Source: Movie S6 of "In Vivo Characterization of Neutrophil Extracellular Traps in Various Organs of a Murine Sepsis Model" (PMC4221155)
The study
The authors use intravital multiphoton microscopy in anaesthetised mice to look at neutrophil extracellular traps (NETs: released DNA with histones and granule proteins) during sepsis, and at how they relate to platelets, leukocytes and vessel walls. Sepsis is induced with intraperitoneal LPS (20 mg/kg); mice are CAG-EGFP transgenic.

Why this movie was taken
It is one of several recordings of NETs and blood cells in the vessels of LPS-treated mice. The vessel is a venule; the organ is not given in the caption, but is probably the exteriorised cecum. Green is EGFP, expressed by host cells; in this paper large round green cells are leukocytes and smaller green bodies are platelets. Red is the NET label given intravenously: SYTOX Orange (DNA, which can also stain nuclei of non-viable cells) or Alexa Fluor 594 anti-histone or anti-neutrophil elastase; which one is not stated. Single merged panel; printed clock from about 4.8 to 22.9 s. Scale bar 20 µm.

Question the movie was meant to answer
How do red-labelled material and platelets behave relative to each other in the venule over these seconds?

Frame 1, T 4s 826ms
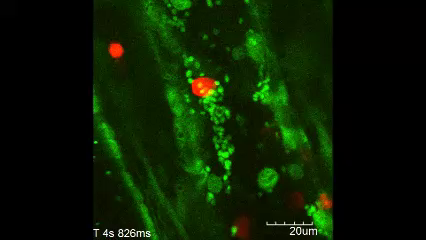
A post-capillary venule normally carries platelets and leukocytes past a quiet endothelium with little sticking. LPS changes this: in other work on sepsis, activated endothelium presents P-selectin and von Willebrand factor, neutrophils roll and arrest, and released DNA-histone fibres bind and activate platelets (reviewed in PMC7738460). This recording asks whether platelets and NET-labelled material hold to each other while blood flows.

Here the venule is already inflamed and prothrombotic. EGFP-expressing wall cells border a lumen roughly 40 µm wide, where dozens of platelets, each about 2 µm, are clustered against a compact NET-label-positive body about 10 µm across. From it the platelets extend some 45 µm along the vessel as a narrowing string, whose upper part includes a ring of platelets about 7 µm across. The shape suggests an aggregate anchored near the body and drawn out by flow, although one frame cannot show flow direction or attachment. Smaller platelet clusters sit at the opposite wall, and round leukocytes of about 8-9 µm lie in the lumen and beside the string's tip.

The labelled body is cell-sized and smooth, with no visible fibres. It could be a neutrophil releasing chromatin, condensed NET material, or simply a dead cell's nucleus if the label is SYTOX Orange. It is not alone: a round labelled body of about 7 µm lies outside the lumen without platelets, and another at the far end of the opposite wall is bordered by platelets and an EGFP-bright cell. Platelet signal overlapping the large body probably means platelets lie on its surface.

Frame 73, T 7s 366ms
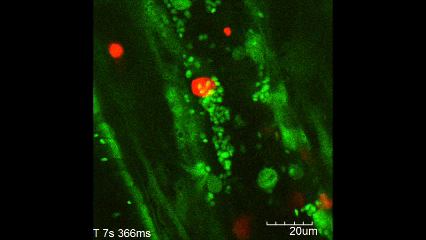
The aggregate is holding against moving blood: over 2.5 s the NET-label-positive body and the main platelet string keep their places, while unattached platelets in the lumen appear and vanish between images. This supports the earlier idea of anchorage, probably through platelet integrins bridged by fibrinogen or von Willebrand factor, though the bonds themselves are not visible. The large round leukocytes also stay put, so they are arrested rather than circulating.

Attachment is looser at the edges. Single platelets beside the body come and go, and its shoulder facing mid-lumen gains platelet signal late in the interval. At the string's thin end, the last platelets now angle toward the neighbouring leukocyte, perhaps through rearrangement or brief capture of passing platelets.

A separate labelled particle, about 3 µm across, has just appeared in the open lumen. It is too small for a whole leukocyte and could be a NET or nuclear fragment; its sudden arrival suggests that flow carried it in.

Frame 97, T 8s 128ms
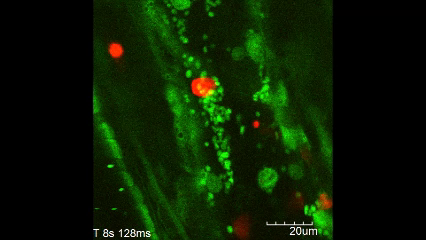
Blood is flowing along the venule from the labelled body toward the string's tip, which supports the idea of an aggregate drawn out downstream. The small labelled particle shows this: if it is one object, it travels about 26 µm in the first 0.25 s and 16 µm in the next (roughly 100, then 65 µm/s), then stays within about 1 µm for the last 0.25 s. It may have been caught on an unseen strand or adherent cell, though a second particle passing the same spot could look the same. A different arrangement of platelets lies beside it each time, so it shows no stable platelet partner.

The large body and its platelets still hold, yet the string is remodelling. Its tip now reaches about 5 µm further, past the neighbouring leukocyte, probably because passing platelets were caught or loosely bound ones were pulled into line.

At the wall beside that leukocyte, adhesion also gives way. A diffuse EGFP-bright body that had stayed in place since the start of the recording leaves its site in the last 0.25 s and lies about 5 µm downstream, against the leukocyte (about 20 µm/s). It is probably a leukocyte just out of focus starting to roll, or a platelet clump letting go. The wall cell's fine processes stay where they were and the mid-lumen leukocyte stays as sharp, so a focus shift does not explain it.

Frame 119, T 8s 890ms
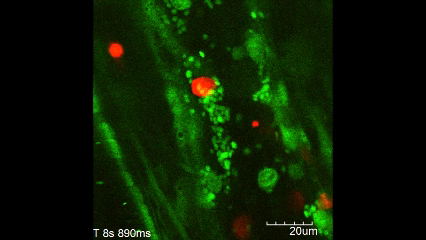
The string's tip was only weakly held: within the first 0.25 s it loses the platelets that had extended past the leukocyte and shortens by about 6 µm, leaving a few dim ones there. Flow probably broke new, low-strength bonds, although platelets tipping out of focus would look similar. The earlier extension was therefore temporary, while the platelets against the NET-label-positive body still hold.

The EGFP-bright body that left the upstream wall now edges past the arrested leukocyte. It pauses beside it until about 8.4 s, then moves roughly 9 µm downstream over the next half second and ends among the bright platelets at the leukocyte's downstream side. This halting advance fits a leukocyte rolling just out of focus: its average of roughly 12 µm/s is the same order as the 7 µm/s measured in LPS-stimulated mesenteric venules (PMC3919751). A loosely held platelet clump sliding along the wall remains possible.

The small labelled particle stays within about 1 µm throughout, which favours capture over a chance second arrival. A platelet appears beside it and is gone in the next image, so the particle is held without retaining that platelet.

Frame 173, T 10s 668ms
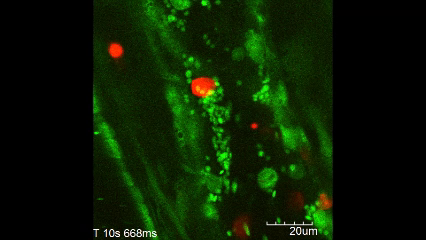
The aggregate's core holds while its downstream edge keeps exchanging platelets: over 1.8 s the NET-label-positive body and the platelets against it stay in place. A side platelet on the string is lost within 0.25 s, and at 9.9 s platelets briefly arc from the string to the neighbouring leukocyte, then are gone in the next image. This fits weak, short-lived bonds at the edge, although passing platelets could line up by chance.

The diffuse EGFP-bright patch beyond that leukocyte rounds up and creeps about 5 µm downstream, mostly after 9.6 s, while bright platelets remain behind it. This favours a slowly rolling leukocyte over simple platelet rearrangement. Its platelets may be held by the wall or the arrested leukocyte, but no tether is visible.

The small labelled particle settles about 1 µm downstream, then stays put without gathering platelets even as others pass, so the label alone does not predict platelet capture here.

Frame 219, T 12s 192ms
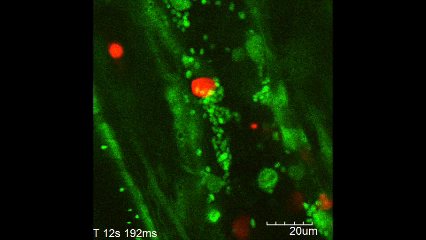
The aggregate's core remains fixed to the NET-label-positive body, while platelet adhesion shifts around its edges. Just upstream of the body, platelets gather within 0.25 s into a compact cluster at the wall and keep that form for the remaining 1.3 s, so they are captured at least for now, probably by activated endothelium or other platelets. Downstream, the loose platelets beside the string's tip wash away within about 0.5 s, but a thin platelet link to the arrested leukocyte lasts to the end of the interval, more durable than the brief arc at 9.9 s. P-selectin binding PSGL-1 could support such a bridge.

The leukocyte beyond is nearly stationary for 1.3 s, then moves about 1 µm and brightens abruptly. Stop-and-go rolling fits, although the brightening probably means that it, or a passing platelet, came into focus. Most platelets trailing it have been lost.

Platelets pass close to the small labelled particle at 11.7 s and are gone in the next image; it still retains none.

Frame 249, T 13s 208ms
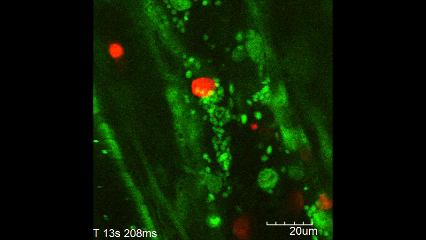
The platelets held next to the NET-label-positive body remain the stable part of this system, while adhesion at its margins keeps forming and failing. The upstream wall cluster keeps its compact form until 12.7 s, then loses much of its bright mass within 0.25 s, leaving a few separate platelets, so its bonds lasted about 2 s in all. The platelet link to the arrested leukocyte also breaks up, leaving a dim platelet at the string's tip and a couple beside the cell. Flow probably outlasted weak contacts that had not been reinforced by activated integrins, although platelets tilting out of focus could contribute.

A new bridge does hold. From 12.2 s a short arm of platelets, about 4 µm long, projects from the ring in the upper string into the lumen and stays through 13.2 s. It meets a dim EGFP-positive body that has not moved since the recording began, so the arm may be pinned at both ends, perhaps along an unseen strand.

The leukocyte beyond creeps about 2 µm downstream in small, even steps, closer to slow, steady rolling than stop-and-go. It looks flatter and smaller at the end, so it may be leaving focus or be a tight platelet clump.

A platelet passes about 3 µm from the small labelled particle at 12.95 s, and none stays beside it afterwards. The particle itself holds its place.

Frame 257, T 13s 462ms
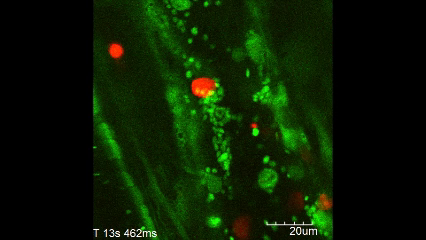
A platelet now touches the small NET-label-positive particle, the closest pairing in this run of images. It is bright and sits against the particle's downstream side, about 3 µm centre to centre, while the particle stays within 0.5 µm. A platelet caught by the particle and swung into its lee by flow would look like this; so would one passing at another depth within the focal slice. It may be the platelet that was about 5 µm upstream 0.25 s earlier, but its identity cannot be followed. Histones or DNA could provide a binding surface, yet one image shows contact, not adhesion. Earlier neighbours were gone by the next image, so persistence is the test.

Other loose platelets in the lumen have been replaced, including those beside the string, so blood is still moving. The large body, its platelets and the string hold their positions, and the leukocyte beyond the string pauses, with no measurable advance.

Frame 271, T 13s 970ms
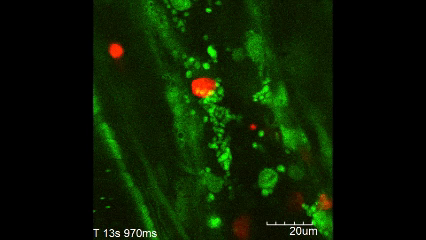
The pairing fails the persistence test: the bright platelet beside the small NET-label-positive particle is gone within 0.25 s. A different-looking, elongated platelet then touches the particle's upstream flank, and it too is gone 0.25 s later, when the nearest platelet lies almost 5 µm away. The particle shifts only about 0.5 µm, so it remains held while platelets pass. Two successive contacts without retention suggest brushing past, overlap in depth or very brief bonds; any exposed DNA or histone was not enough for lasting capture here.

Platelets do reach other surfaces. A few bright ones appear along the string's wall-facing flank in the last 0.25 s, and a small group now sits at the downstream edge of the mid-lumen leukocyte, where shear is probably lower. Whether they bind is still open. A bright clump about 6 µm long, perhaps a small circulating aggregate, has also appeared upstream of the large labelled body. That body and its attached platelets remain fixed.

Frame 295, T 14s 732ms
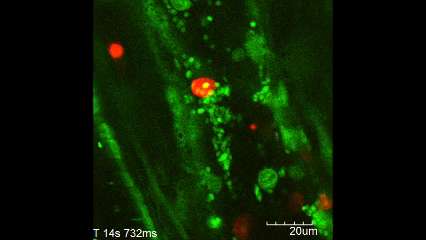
The large NET-label-positive body now appears to be recruiting platelets directly. A bright platelet reaches its upstream edge at 14.2 s, and by 14.5 s one overlaps its middle, about 3.5 µm downstream, where it stays within about 0.5 µm at 14.7 s. If this is a single platelet, it landed, crept along the surface with the flow and then arrested, as firmer integrin bonds taking over from brief tethers would predict. Extracellular DNA-histone could be the ligand, but so could platelets or von Willebrand factor already coating the body.

The circulating clump upstream of the body is gone by 14.2 s, just as bright platelets appear on the body's mid-lumen shoulder. Part of the clump may have landed there. The shoulder group changes arrangement but persists to the end.

Elsewhere, adhesion fails: the group at the mid-lumen leukocyte's downstream edge and the bright platelets on the string's wall-facing flank are lost. The small labelled particle still retains no platelets.

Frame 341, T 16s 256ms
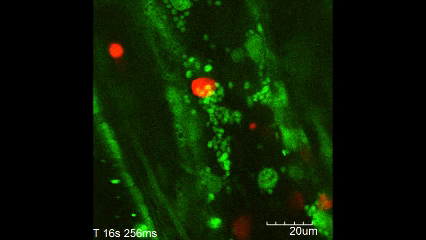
The NET-label-positive body keeps its newest platelet. The platelet overlapping it at 14.7 s creeps about 1 µm farther downstream, slows, and joins the other overlapping platelets by 16.3 s. Retention for more than 1.5 s strengthens the case for firm adhesion, though whether it grips DNA-histone or platelets already on the surface is unresolved.

The shoulder platelets are bound to the aggregate but not fixed. They shift slowly down its lumen-facing side and by 15.75-16.0 s thicken the short arm that has projected from the ring in the upper string since 12.2 s, where they stay to 16.3 s. If these are the same platelets, they moved roughly 10 µm in 1.5 s, about a tenth of the free particle's earlier speed. Flow is probably dragging a tethered group along as bonds break and re-form, a route by which platelets caught upstream could feed the string. They halt where the arm meets a dim, stationary EGFP-positive body in the lumen, which suggests that the arm caught them there.

The arm's tip remains about 6 µm from the small labelled particle, which holds its place and still retains no platelets. The leukocyte beyond the string has stopped advancing.

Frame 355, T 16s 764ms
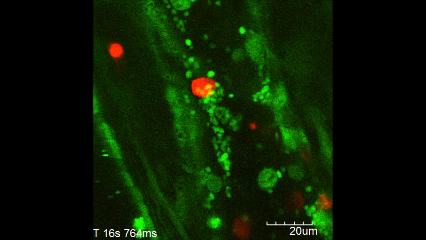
The large NET-label-positive body may be capturing another platelet. A bright one that was just upstream moves about 3 µm with the flow by 16.5 s, stops against the body's upstream edge, and is still there 0.25 s later. The similar arrival at 14.2 s then crept along the surface, so this may be the first step of the same sequence. The platelets already overlapping the body stay put.

On the string, a bright clump joins the tip of the arm at 16.5 s and is lost by 16.8 s, leaving a dimmer tip about 3 µm farther downstream: the tethered group is still sliding, and new attachments there are weak. The arm springs from the ring of platelets, about 7 µm across with a darker centre, that has been part of the upper string since the recording began. That ring is perhaps platelets coating a leukocyte, or simply platelets packed around a gap, and its persistence marks it as part of the stable aggregate.

The small labelled particle holds without platelets. A platelet newly touches the mid-lumen leukocyte's flank, but one image cannot show adhesion.

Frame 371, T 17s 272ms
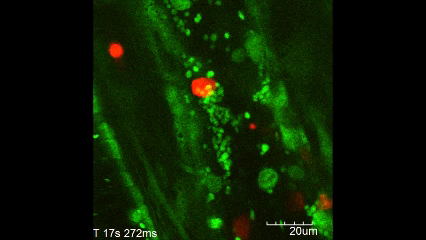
The large NET-label-positive body keeps its newest platelet. The one that stopped at its upstream edge at 16.5 s is still there at 17.3 s, and the overlapping platelets also hold. It has not crept along the surface as the previous arrival seemed to, so the same landing-and-creeping sequence is not supported so far; its bonds may have firmed where it landed.

More platelets may be approaching through the wall group just upstream. A bright one appears in that group at 17.0 s, and by 17.3 s a bright platelet lies about 2 µm nearer the body, perhaps the same cell moving between weak bonds.

Elsewhere, capture fails. Bright platelets join the opposite-wall cluster for one image, the flank platelet on the mid-lumen leukocyte is lost, and the string's tip thins, although one small platelet stays on that leukocyte's downstream edge. More loose platelets are now passing, yet the nearest bright one is about 5 µm from the small labelled particle, which still retains none.

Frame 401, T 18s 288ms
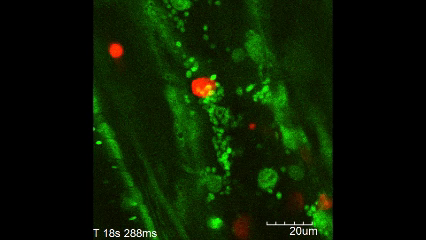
The large NET-label-positive body keeps capturing platelets at its upstream face. Several bright ones crowd there at 17.5 s, including one overlapping the body, but by 17.8 s most are gone. One remains and shifts about 2 µm onto the lumen-facing shoulder, then stops from 18.0 s. If it is the earlier arrival, it rested at the edge for over a second and then crept after all, in keeping with the landing-and-creeping sequence; exchange during the crowding is possible. The overlapping platelets still hold.

Fast-flowing platelets escape the small labelled particle. Two slender platelets, end to end, appear upstream at 17.8 s; a similar pair lies about 35 µm downstream 0.25 s later (roughly 135 µm/s if the same). A straight path would pass within about 2 µm of the particle, which neither moves nor retains them.

On the string, bright platelets at its waist at 18.0 s are lost by 18.3 s, while the ring persists. The small platelet on the mid-lumen leukocyte's downstream edge also remains, favouring true adhesion there, perhaps P-selectin–PSGL-1.

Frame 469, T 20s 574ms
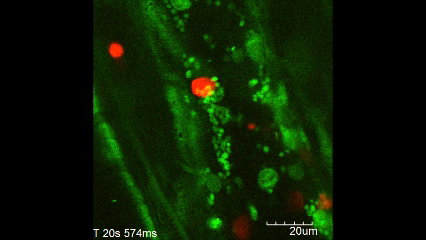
The large NET-label-positive body is consolidating its platelets: the one that stopped on its lumen-facing shoulder at 18.0 s is still there at 20.6 s, and the overlapping platelets also hold. Retention for over 2.5 s under flow suggests firm adhesion, probably integrin-supported. Its surface is still selective, as another bright platelet at the wall-facing edge at 19.3 s is gone 0.25 s later.

The mid-lumen leukocyte shows weaker capture. A slender platelet lies on its upstream edge from 18.8 s, shifts by 19.6 s, and is lost by 20.1 s. The small platelet at its downstream edge persists, consistent with protection from shear in the cell's lee. The loose platelets beyond the string's tip also disperse.

The small labelled particle now has its longest platelet contact. A dim platelet touches its upstream flank at 20.1 s, lies beside it about 2 µm away at 20.3 s, and a fainter speck is just downstream, within 3 µm, at 20.6 s. The orderly sequence favours one platelet slipping around the particle for about 0.5 s on weak bonds, though separate passing platelets cannot be excluded.

On the upstream opposite wall, a platelet arriving at 20.1 s is still held at 20.6 s, with a faint thin tail pointing upstream, as expected for a platelet hanging from a tether.

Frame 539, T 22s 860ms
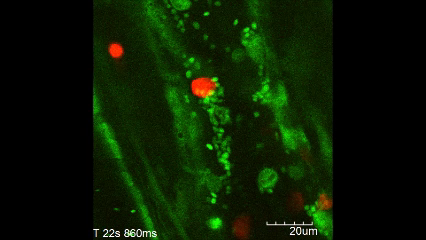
The small NET-label-positive particle comes loose, ending about 13 s of capture. At 20.8 s a bright platelet lies almost against it, about 3.5 µm centre to centre, and the particle has shifted about 1 µm away from that platelet. At 21.1 s the particle, still bright, is 10 µm downstream; by 21.3 s a dim labelled spot lies about 18 µm farther on, near the mid-lumen leukocyte, and it is lost by 21.6 s. Its tether therefore failed and flow carried it away, sinking out of focus. The platelet may have knocked or dragged it, but timing alone cannot show that; no platelet stays against it as it leaves.

The large body keeps its shoulder platelet, but not every partner: the overlapping platelet caught at about 14.5 s fades and is no longer distinct by 21.3 s, after more than 6 s. Even the stable core turns over slowly, although slipping out of focus is possible. A bright platelet touches its upstream edge at 22.6 s and is gone in the next image.

On the upstream opposite wall, the platelet with a thin upstream tail holds within about 0.5 µm until 21.3 s, then slips downstream by 21.8 s; further platelets gather there and the cluster grows through 22.9 s. In other work, membrane tethers pulled from platelets on von Willebrand factor prolong adhesion in this way (PMC6763557).

At the string's tip, a thin platelet link to the arrested leukocyte re-forms and lasts from about 21.6 s to the end. Two platelets remain at that leukocyte's downstream side from 20.8 s.

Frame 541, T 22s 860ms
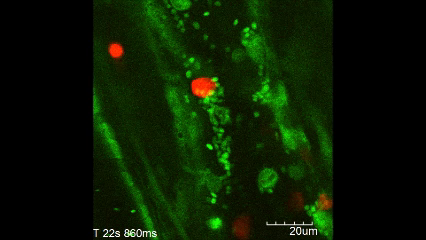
The venule shows no new behaviour here: the clock still reads 22.86 s and every platelet, including the loose ones in flowing blood, lies exactly where it did, so this is the same scan repeated. It cannot test whether the platelets newly gathered on the opposite wall are retained, or strengthen the case for the link to the arrested leukocyte.

The recording therefore ends with platelets still held against the large NET-label-positive body and the string trailing downstream, while the small labelled particle is absent from its former site. Over about 18 s, label-positive material and platelets stayed together at the large body, and platelets also stayed beside a labelled body and an EGFP-bright cell at the far downstream wall, but never lastingly at the small particle. That fits stable adhesive sites with weak, exchanging margins, but whether platelets grip DNA-histone, a dead cell's surface or other platelets remains unresolved.

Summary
In this inflamed venule, adhesion competes with flow, producing a stable platelet core and exchanging margins. From 4.8 to 22.9 s, platelets cluster against a fixed, roughly 10 µm NET-label-positive body and trail about 45 µm downstream as a string that includes a platelet ring. The body gains platelets at 14.2-14.7 s and 16.5-18.0 s; one holds its lumen-facing shoulder from 18.0 s to the end, while the one caught at 14.5 s is no longer distinct by 21.3 s. Contacts at the string's tip form and fail within seconds. From 12.2 s a short platelet arm bridges the ring to a dim stationary body in the lumen; platelets sliding from the large body thicken it at about 16 s, and it thins away before the end.

A small labelled particle arrives at about 7.4 s, lodges by 7.9 s, and at 21.1 s is carried off downstream. One leukocyte stays arrested mid-lumen. Another EGFP-bright body, a probable leukocyte, leaves its wall site at about 8 s, travels some 24 µm by halting steps and stops at about 13.5 s. Integrins, von Willebrand factor and P-selectin probably support these bonds, but none is visible.

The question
Partly answered. Platelets and labelled material stay together at the large body throughout, with new arrivals retained for seconds. The small particle held for about 13 s without lasting platelet partners: contacts at 13.5 and 13.7 s each lasted one image, and the longest, from 20.1 s, about 0.5 s. It then detached: it is seen 10 µm and then 28 µm downstream in successive images.

Platelets also persist near a labelled body at the far downstream wall, although an EGFP-bright cell borders them too. A cluster on the opposite wall persists without visible label. The label is therefore neither sufficient nor necessary for capture here, and these frames cannot show whether platelets bind NET DNA-histone or a dead cell.

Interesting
1. Platelets appear to land on the large body, creep, then arrest (14.2-16.3 s; 16.5-18.0 s). Weak tethers may give way to firm integrin bonds. Confidence is moderate to low, because identities are uncertain between images. Test: image sparsely labelled platelets faster, with GPIb or αIIbβ3 blockade.

2. The small particle remains held while platelets pass. Its surface may lack platelet ligands, or high shear may prevent capture; in other work, DNA bound to von Willebrand factor reduces platelet binding to it (PMC7367192). Confidence is high for poor retention, low for the cause. Test: co-label DNA, histone and von Willebrand factor, measure local flow, and compare particles of different sizes before and after DNase.

3. A small platelet-like body persists at the mid-lumen leukocyte's downstream edge throughout (4.8-22.9 s), whereas an upstream platelet lasts only from 18.8 s until it is lost by 20.1 s. The cell's lee may shelter weak P-selectin-PSGL-1 bonds, although the body could be the leukocyte's own protrusion. Confidence is high for persistence, low for mechanism. Test: map platelet dwell time around many arrested leukocytes with a platelet marker, with and without P-selectin blockade.

4. A platelet on the upstream opposite wall hangs for about 1 s (20.3-21.3 s) with a thin upstream tail, before a cluster grows there. It resembles a membrane tether, known from other work to prolong platelet adhesion (PMC6763557). Confidence is moderate for the tail, low for its nature. Test: faster imaging with a membrane dye and GPIb blockade.

